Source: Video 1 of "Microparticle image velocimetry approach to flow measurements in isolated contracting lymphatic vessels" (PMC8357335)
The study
The authors isolate lymphatic vessels from Sprague-Dawley rats, cannulate them in a chamber at 36 to 38°C, seed the fluid with tracer particles and film particle motion to measure flow.

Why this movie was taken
It shows a segment of thoracic duct containing a valve. Translumenal pressure is 2 cm H2O and the axial pressure gradient is −1 cm H2O (inflow reservoir higher than outflow, so pressure drives flow forward). There is no fluorescence: the image is greyscale transmitted or scattered light under continuous illumination, and the tracers are plain 1 µm polystyrene particles. Single panel, recorded at 1000 frames per second. No clock or scale bar is printed; the full camera field is given as 659 × 512 µm, but whether this file shows all of it is not stated. Many frames in the file are repeats, so playback time is not real time.

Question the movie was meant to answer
How does fluid, traced by the particles, move around the valve leaflets under this pressure gradient?

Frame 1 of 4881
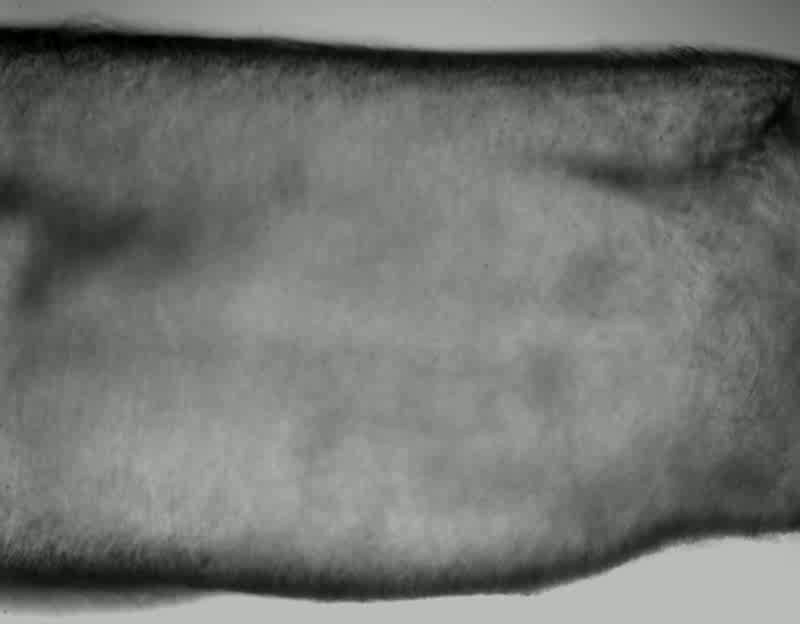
The thoracic duct is the rat's largest lymphatic, and the segment here is held open by fluid at 2 cm H2O. Its thin wall carries lymphatic muscle over an endothelial lining, and the endothelium folds inward around a thin matrix core to make the valve leaflets. In lymphatics generally, the leaflets taper downstream into a funnel within a widened sinus: forward pressure parts them, while a reversed gradient fills the sinus pockets and presses them shut. Muscle contraction can thus push lymph one way. Here the reservoirs supply a steady forward gradient, so the tracers should reveal whether fluid leaves the valve as a jet, and whether it slows or recirculates behind the leaflets.

The duct now looks distended, with smooth, dark walls around a wide lumen. It narrows toward one end, where an oblique fold and a faint curved line probably mark leaflet attachment, with the bulge beside them being the sinus. The blurred dark band at the opposite end may be a leaflet margin or commissure out of focus. The gradient favours an open valve, but I cannot see the orifice clearly enough to confirm that. Nor can one frame show flow direction, leaflet movement or contraction; few tracers can be told apart from wall texture.

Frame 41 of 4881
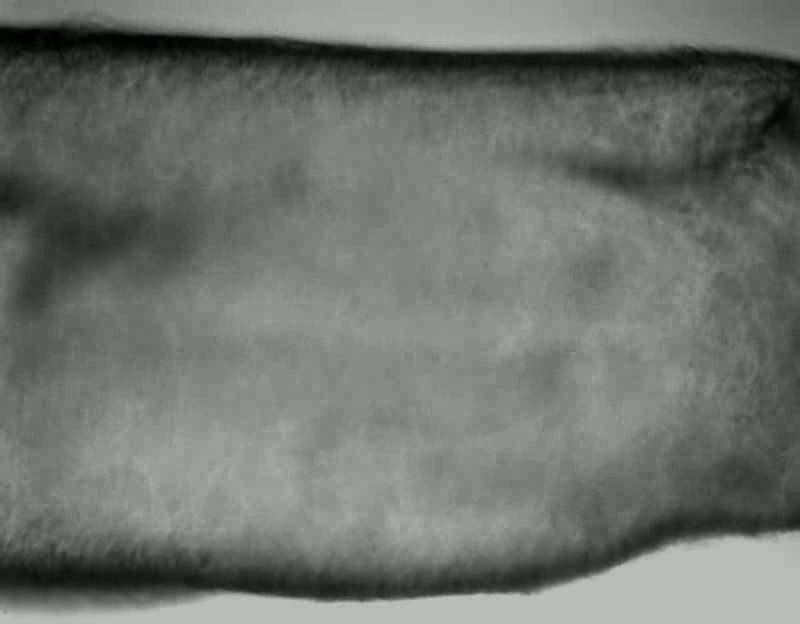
Fluid behind the leaflet is already turning over slowly, while the duct wall around it holds still. In the pocket between the oblique fold and the nearby wall, fine dark particles creep along the wall toward the narrowed end, at very roughly 0.1-0.2 mm/s. A little farther along the same wall, beyond the end of the fold, particles drift the opposite way, toward the dark band, at about 0.3 mm/s. Flow near the wall therefore divides close to the fold's free end, with one part running back into the pocket. That is what a recirculating pocket behind an open leaflet would produce.

Both wall edges, the fold and the dark band stay in register, so pressure load and wall tension appear balanced. This says little about whether the muscle is quiescent: at 1000 frames per second the interval lasts at most about 40 ms, and a lymphatic contraction generally takes a second or more. The soft patches and the small mid-lumen speck also stay put, so they probably belong to the wall, leaflets or optics. The main stream in mid-lumen is not yet readable.

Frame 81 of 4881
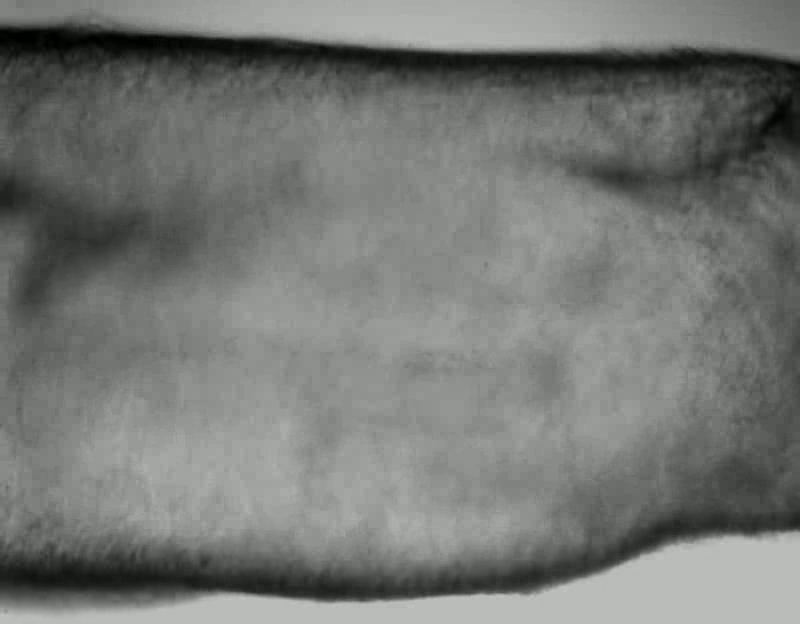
Fluid is now visibly carrying material along the middle of the duct. A loose row of dark granules emerges beside one of the fixed soft patches in mid-lumen and shifts step by step away from the narrowed end, toward the dark band opposite, at roughly 2-3 mm/s if the file shows the full camera field. The small speck, fold and walls stay put, so the row is moving relative to the vessel. The granules could be tracer clumps or out-of-focus particles, or possibly lymph cells.

If this is the forward stream driven by the gradient, the narrowed end is upstream, and the oblique fold there would be where the leaflets begin, running downstream toward the dark band. Transport along the axis would fit an open valve, though the orifice remains unseen. Behind the fold, the pocket particles keep creeping along the wall the other way, toward the narrowed end, more than ten times slower. Forward flow in the lumen and return flow behind the leaflet thus coexist, as expected if the passing stream drags the pocket fluid round. The still walls show no contraction that could be driving either.

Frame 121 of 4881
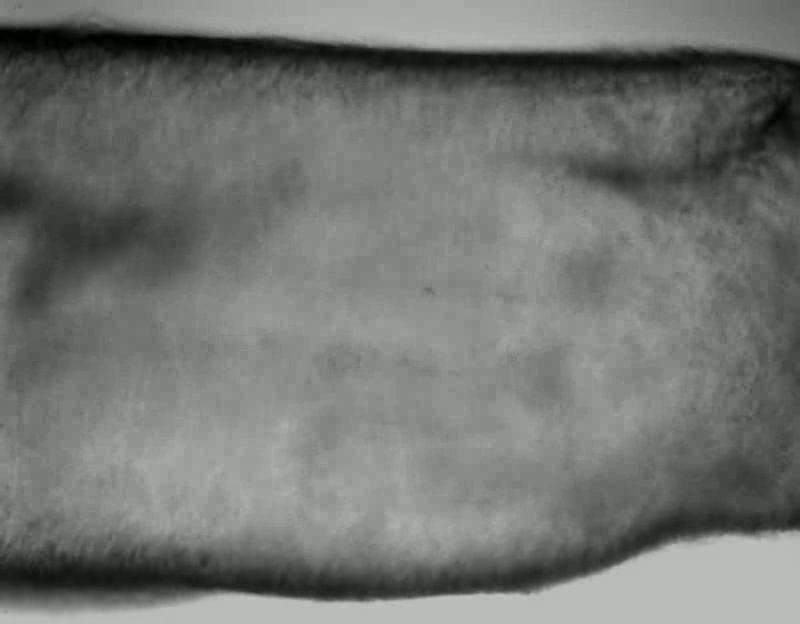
The fluid is carrying material along the duct axis, now shown more firmly by one compact dark particle. It moves almost parallel to the walls, away from the narrowed end, at about 3-4 mm/s at first, while the small speck nearby stays fixed. The granular row travels the same way but covers less distance because it is farther downstream: past the same point along the duct, both move at much the same speed. The stream is therefore slowing as it leaves the valve region and enters the wider duct, as conservation of volume requires when the cross-section of a stream grows.

Granules beside the oblique fold also run downstream but veer toward the wall, which traces the stream spreading past the leaflet into the sinus. Part of that fluid does not carry on: in the pocket behind the fold, particles rise toward the wall, turn, and move back along it toward the narrowed end. So the spreading stream feeds a slow return flow behind the leaflet. Wall and fold hold still, which fits the imposed gradient, rather than contraction, driving the flow.

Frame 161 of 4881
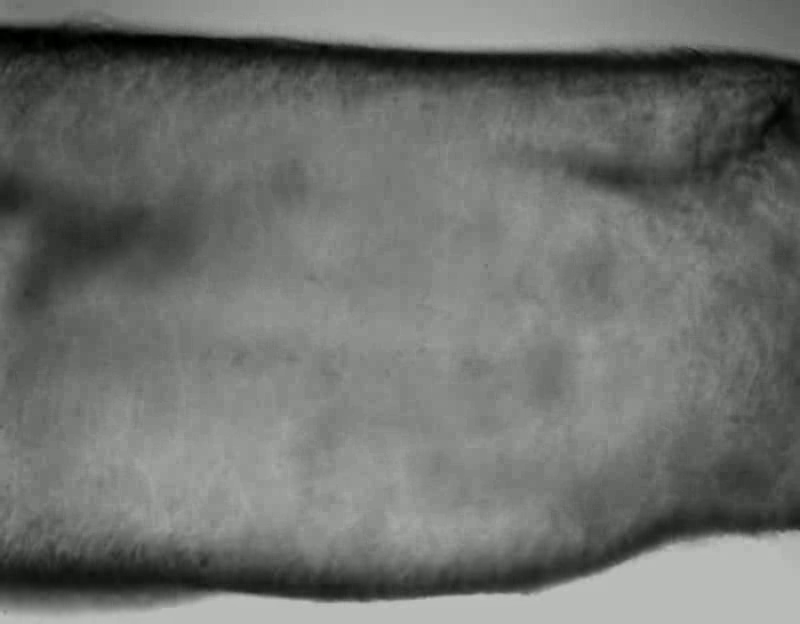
Fluid continues to run steadily downstream, and the compact particle shows the stream slowing as it spreads. Its steps shorten from about 3 mm/s to a little under 2 mm/s as it travels away from the narrowed end, until it fades into the mid-lumen texture. The granular row, already farther downstream, now covers almost the same distance over the interval, so the slowing belongs to place rather than to a fall in driving pressure. The particle's path tilts slightly toward the side of the oblique fold, as expected of fluid filling a widening duct.

More granules follow on almost the same line, and repeated passage along one path fits a stable, laminar stream. Behind the fold, particles still creep back along the wall toward the narrowed end, so the pocket keeps circulating beside the faster stream. Such a pocket would be washed gently rather than left stagnant, which in a living duct could limit the build-up of cells and proteins behind a leaflet. The walls, fold and dark band hold still, so the reservoir gradient remains the likeliest driver. An open valve is implied rather than seen.

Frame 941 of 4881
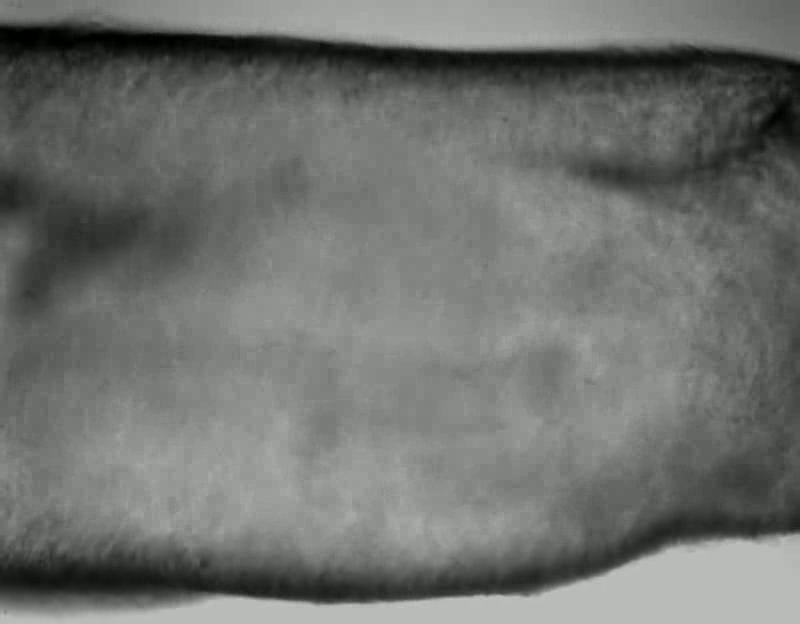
The duct is still a steadily perfused conduit, but its wall has begun to move slowly. Where the duct tapers toward the narrowed end, it first tightens by well under 1%, then widens to about 1% beyond its earlier diameter, from roughly 410 to 414 µm. The broad sinus widens by a little under 1% over the same period. Both walls move apart, so this is a real change in diameter, although far too small to count as a pumping stroke. Even without repeats, 780 frames are under 0.8 s, so muscle activity is not excluded. The whole vessel also sways slightly sideways, without changing width.

The fluid has carried away the earlier dark clusters, while other granules pass around the lower soft patch along the same lane. The small speck is still exactly where it was although the vessel sways, so it probably lies in the optical path rather than in the duct. Behind the fold, particles continue to circle: up toward the wall, back along it toward the narrowed end, and down again. The slow eddy is therefore a lasting feature of this open valve rather than a passing disturbance.

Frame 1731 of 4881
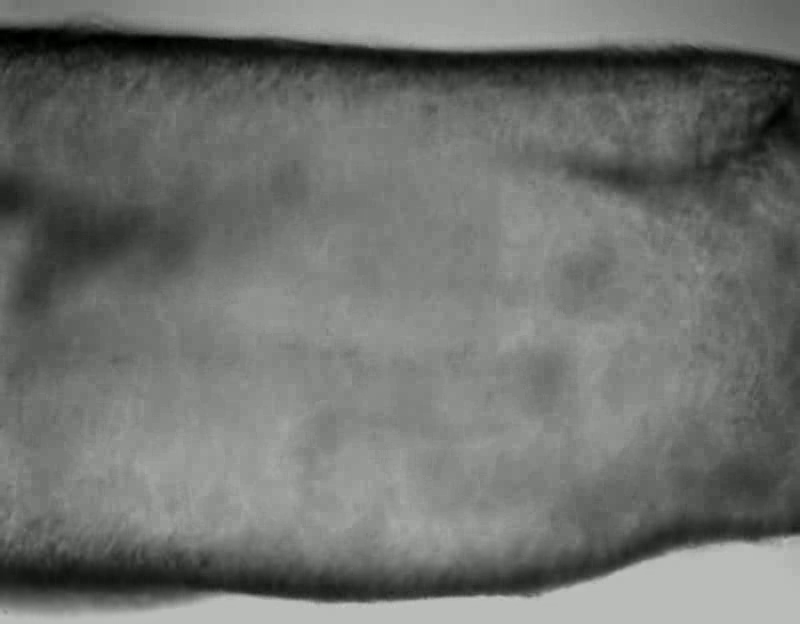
The valve segment is passing a steady forward stream while its wall slowly swells and begins to subside. Where it tapers toward the narrowed end, the duct widens by about 2%, to some 423 µm, before shrinking back by about 1%; the sinus peaks earlier, by roughly 0.3 s. The cause is not visible, and there is no large contraction. A faster sideways sway, about every 0.16 s, carries both walls the same way and grows stronger, so it looks like vibration rather than a change in diameter.

A compact particle runs toward the far end in nearly equal steps, drifting slightly toward the fold side, and a looser string follows on almost the same lane. If the file shows the full camera field, it travels at roughly 2 mm/s, or faster if repeats shorten the real time. In a duct about 0.4 mm wide, watery fluid at such speeds would have a Reynolds number near 1, so orderly flow is expected. Slow eddies can still form behind an obstacle in such flow, and one does here: particles behind the fold keep circling, moving back toward the narrowed end along the wall.

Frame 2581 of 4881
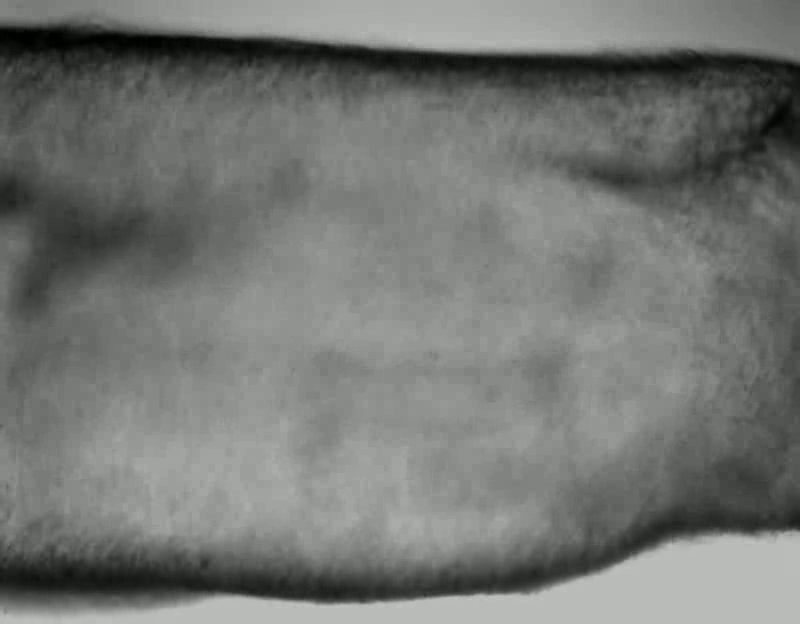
The duct has tightened smoothly at its upstream end and is now close to its narrowest there. The tapering part has lost about 3% of its diameter, from roughly 419 to 406 µm, and the narrowed end about 2%, with both walls moving inward. The sinus tightened earlier and by less, and has already recovered. The wall texture hardly shifts along the duct, so sliding of the vessel cannot explain the change, although a small rotation still could.

This could be a weak rise in muscle tone. The interval, up to 850 ms, would leave time for a strong contraction to develop: in another recording of the same study, a valve segment narrows by about 40% within some 600-700 frames. A change of 3% is therefore small in size, not merely cut short by the view. The sideways sway, about six times a second at most speeds allowed by the file, still moves both walls together.

Granules still pass along the mid-lumen lane at an unchanged speed, so the tightening does not visibly alter the stream. Particles behind the fold keep circling back toward the narrowed end. I see no leaflet closing.

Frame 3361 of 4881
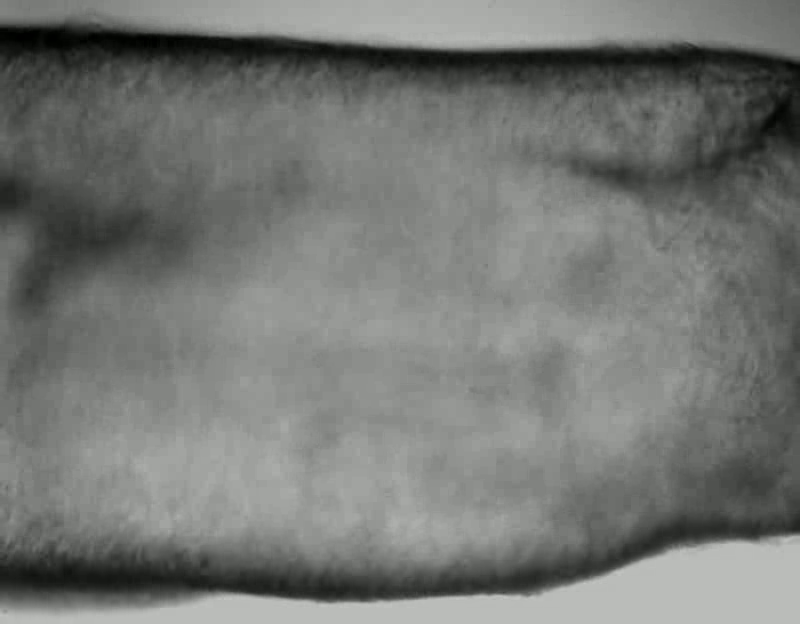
The duct's upstream end has eased open again, so the tightening was reversible. The tapering part regains about 3%, to some 420 µm, and then starts to narrow by the end of the interval; the narrowed end gains about 2%, and the oblique fold draws back slightly upstream. The sinus reached its widest about 0.3 s earlier and is already falling. A pressure change in the fluid would be expected to reach both places almost together, so the delay leans toward something local to the wall, such as a weak wave of muscle tone, but a slow rocking of the mounted vessel could also give it.

Contractions of this kind of vessel can be far larger: a valve segment in another recording of the same study narrows by about 40% and recovers. Here the movement is too small to pump much fluid.

The pressure-driven stream continues at the same speed through mid-lumen. Particles behind the fold still run back along the wall toward the narrowed end, so the eddy survives both tightening and widening of the duct around it. Leaflet closure is not visible.

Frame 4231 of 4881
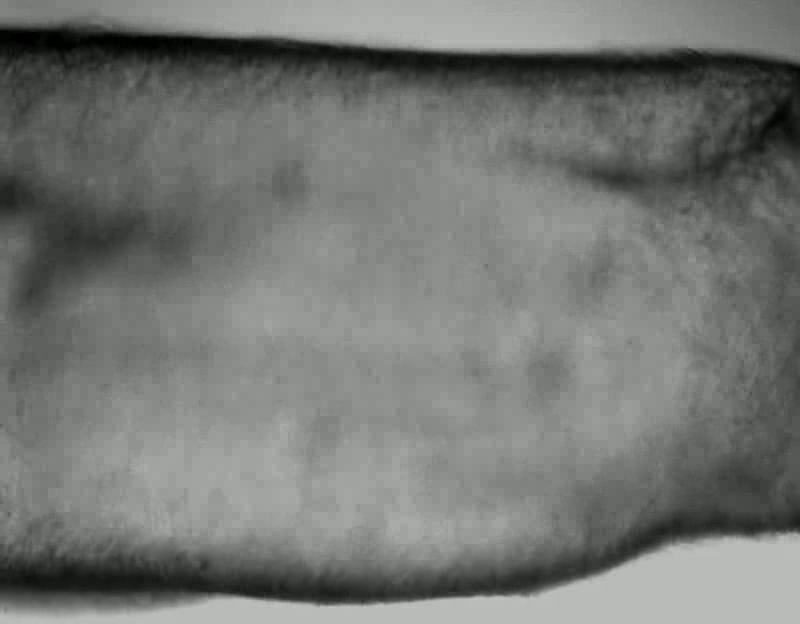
The duct's upstream end has narrowed once more and is just starting to widen, so this wall movement recurs rather than being a single twitch. The tapering part loses about 2%, from roughly 419 to 409 µm, before recovering slightly; the narrowed end loses about 1.5%, less than in the previous tightening. The sinus changes by less than 1% and is already widening. The fold and the shoulder of the wall have moved slightly downstream, while the dark band keeps its place along the duct.

A small rhythmic fluctuation in muscle tone would fit. The lower compliance to such tone in the sinus would also make sense, since in mouse lymphatic valves muscle is less dense in the sinus than in the tubular part (PMC10915029). Twisting of the mounted vessel or a slow pressure ripple could look similar, and a full contraction would narrow the duct much more.

Granules continue downstream along the mid-lumen lane with no change in speed. Behind the fold the return flow toward the narrowed end is still there, so the circulating pocket has lasted through two cycles of wall movement. Valve closure is not visible.

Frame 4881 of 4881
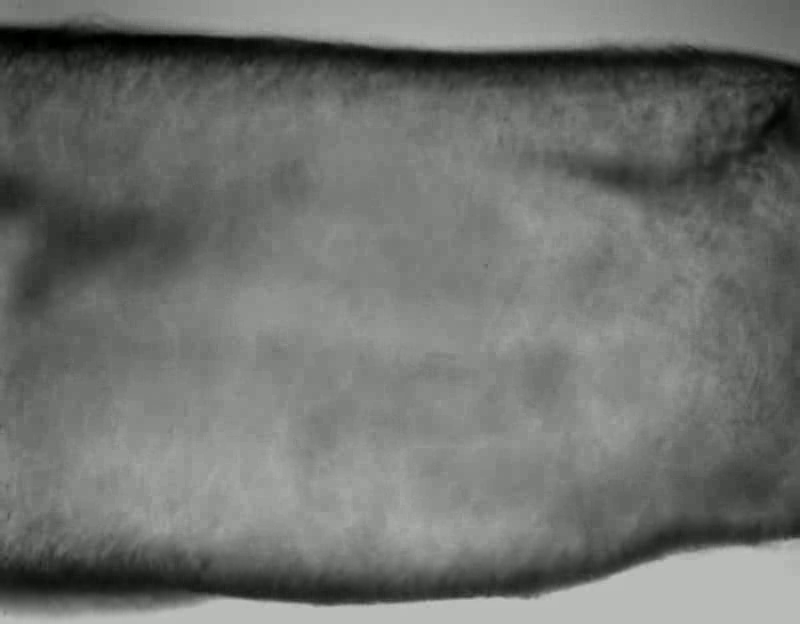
The duct's upstream end has widened again, with both walls moving apart: the tapering part gains about 2.5%, to some 421 µm, and the narrowed end about 2%, while the sinus gains only a fraction of a percent. In the last frames both walls swing to the same side, which is the sideways sway of the vessel rather than further widening. Repeated changes this small could be weak rhythmic tone or slow rocking of the mount; neither is a pumping beat. In other studies of rat thoracic duct, imposed flow reduces the size and rate of contractions, through the endothelium (PMC6456495), so a perfused duct that barely contracts is plausible, but that is not tested here.

The mid-lumen speck has kept its place throughout while the vessel sways, so it lies in the optical path and not in the fluid.

Overall, the tracers show a forward stream that leaves the valve region fast, spreads and slows in the wider duct, and drives a slow, lasting eddy in the pocket behind the visible leaflet. The orifice and leaflet edges are still not seen, and the opposite pocket carries too few readable particles to judge.

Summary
The thoracic duct acts here as a pressurised, perfused conduit. Fluid runs forward through mid-lumen, from the narrowed end toward the dark band, at the same speed throughout. It is fastest where it emerges from the valve region, roughly 4-5 mm/s, and slows to under 2 mm/s as it spreads into the wider duct. In the pocket between the oblique fold and the wall, particles circle slowly from the first frames to the last.

The wall moves a little. Where the duct tapers toward the narrowed end, its diameter rises and falls smoothly by about 4% in total, widest near frames 1490 and 3260 and rising again at the end. The sinus changes by about 1% and leads by roughly 300 frames. The whole vessel also sways sideways about every 160 frames, more strongly after about frame 1500, with both walls moving together. No large contraction or leaflet closure appears. The lamp flicker fits 120 Hz mains at 1 ms per frame of the file, so the movie probably spans about 4.9 s.

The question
Largely answered for one side of the valve. Fluid leaves the valve region as a fast central stream that fans out toward both walls and slows about threefold over the field. Near the wall beside the fold it divides: one part carries on downstream, and the other turns back toward the narrowed end, sinks toward the fold and rejoins the outflow, making a closed eddy behind the leaflet, about 0.12 mm long. Fluid there moves at roughly 0.1-0.25 mm/s, ten or more times slower than the stream. Computed flow through lymphatic valves also has recirculation zones near the leaflets (PMC11141778). The part of the loop behind the dark fold is hidden, the orifice is not seen, and the opposite pocket has too few readable tracers to judge.

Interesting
1. The eddy lasts even though the Reynolds number is only about 1. It is probably a viscous eddy, dragged round by the passing stream, rather than one shed by inertia. If so, its speed should scale with the stream; stepping the axial pressure while tracking the pocket would test this. I am confident of the eddy, less so of its driver.

2. The taper changes diameter about every 1,770 frames (1.8 s or less), after the sinus. A weak contraction wave running upstream is possible: in rat mesenteric lymphatics contraction waves normally favour that direction, and imposed flow weakens them (PMC12148206). In other recordings of this study, a valve segment contracts by about 40%, so this would be a strongly suppressed version. Slow rocking of the mount is the alternative. Calcium-free solution, with a view of both ends, would separate them.

3. The sway of about 0.16 s is vibration of the vessel or stage, since it leaves the diameter almost unchanged. It is not a contraction, and pump pulsation of the lumen is unlikely.

4. Stream speeds of 2-5 mm/s seem low for 1 cm H2O acting across a short duct this wide. Cannulas and tubing may take most of the pressure drop, leaving little across the valve. Pressures measured on either side of the valve would resolve it.

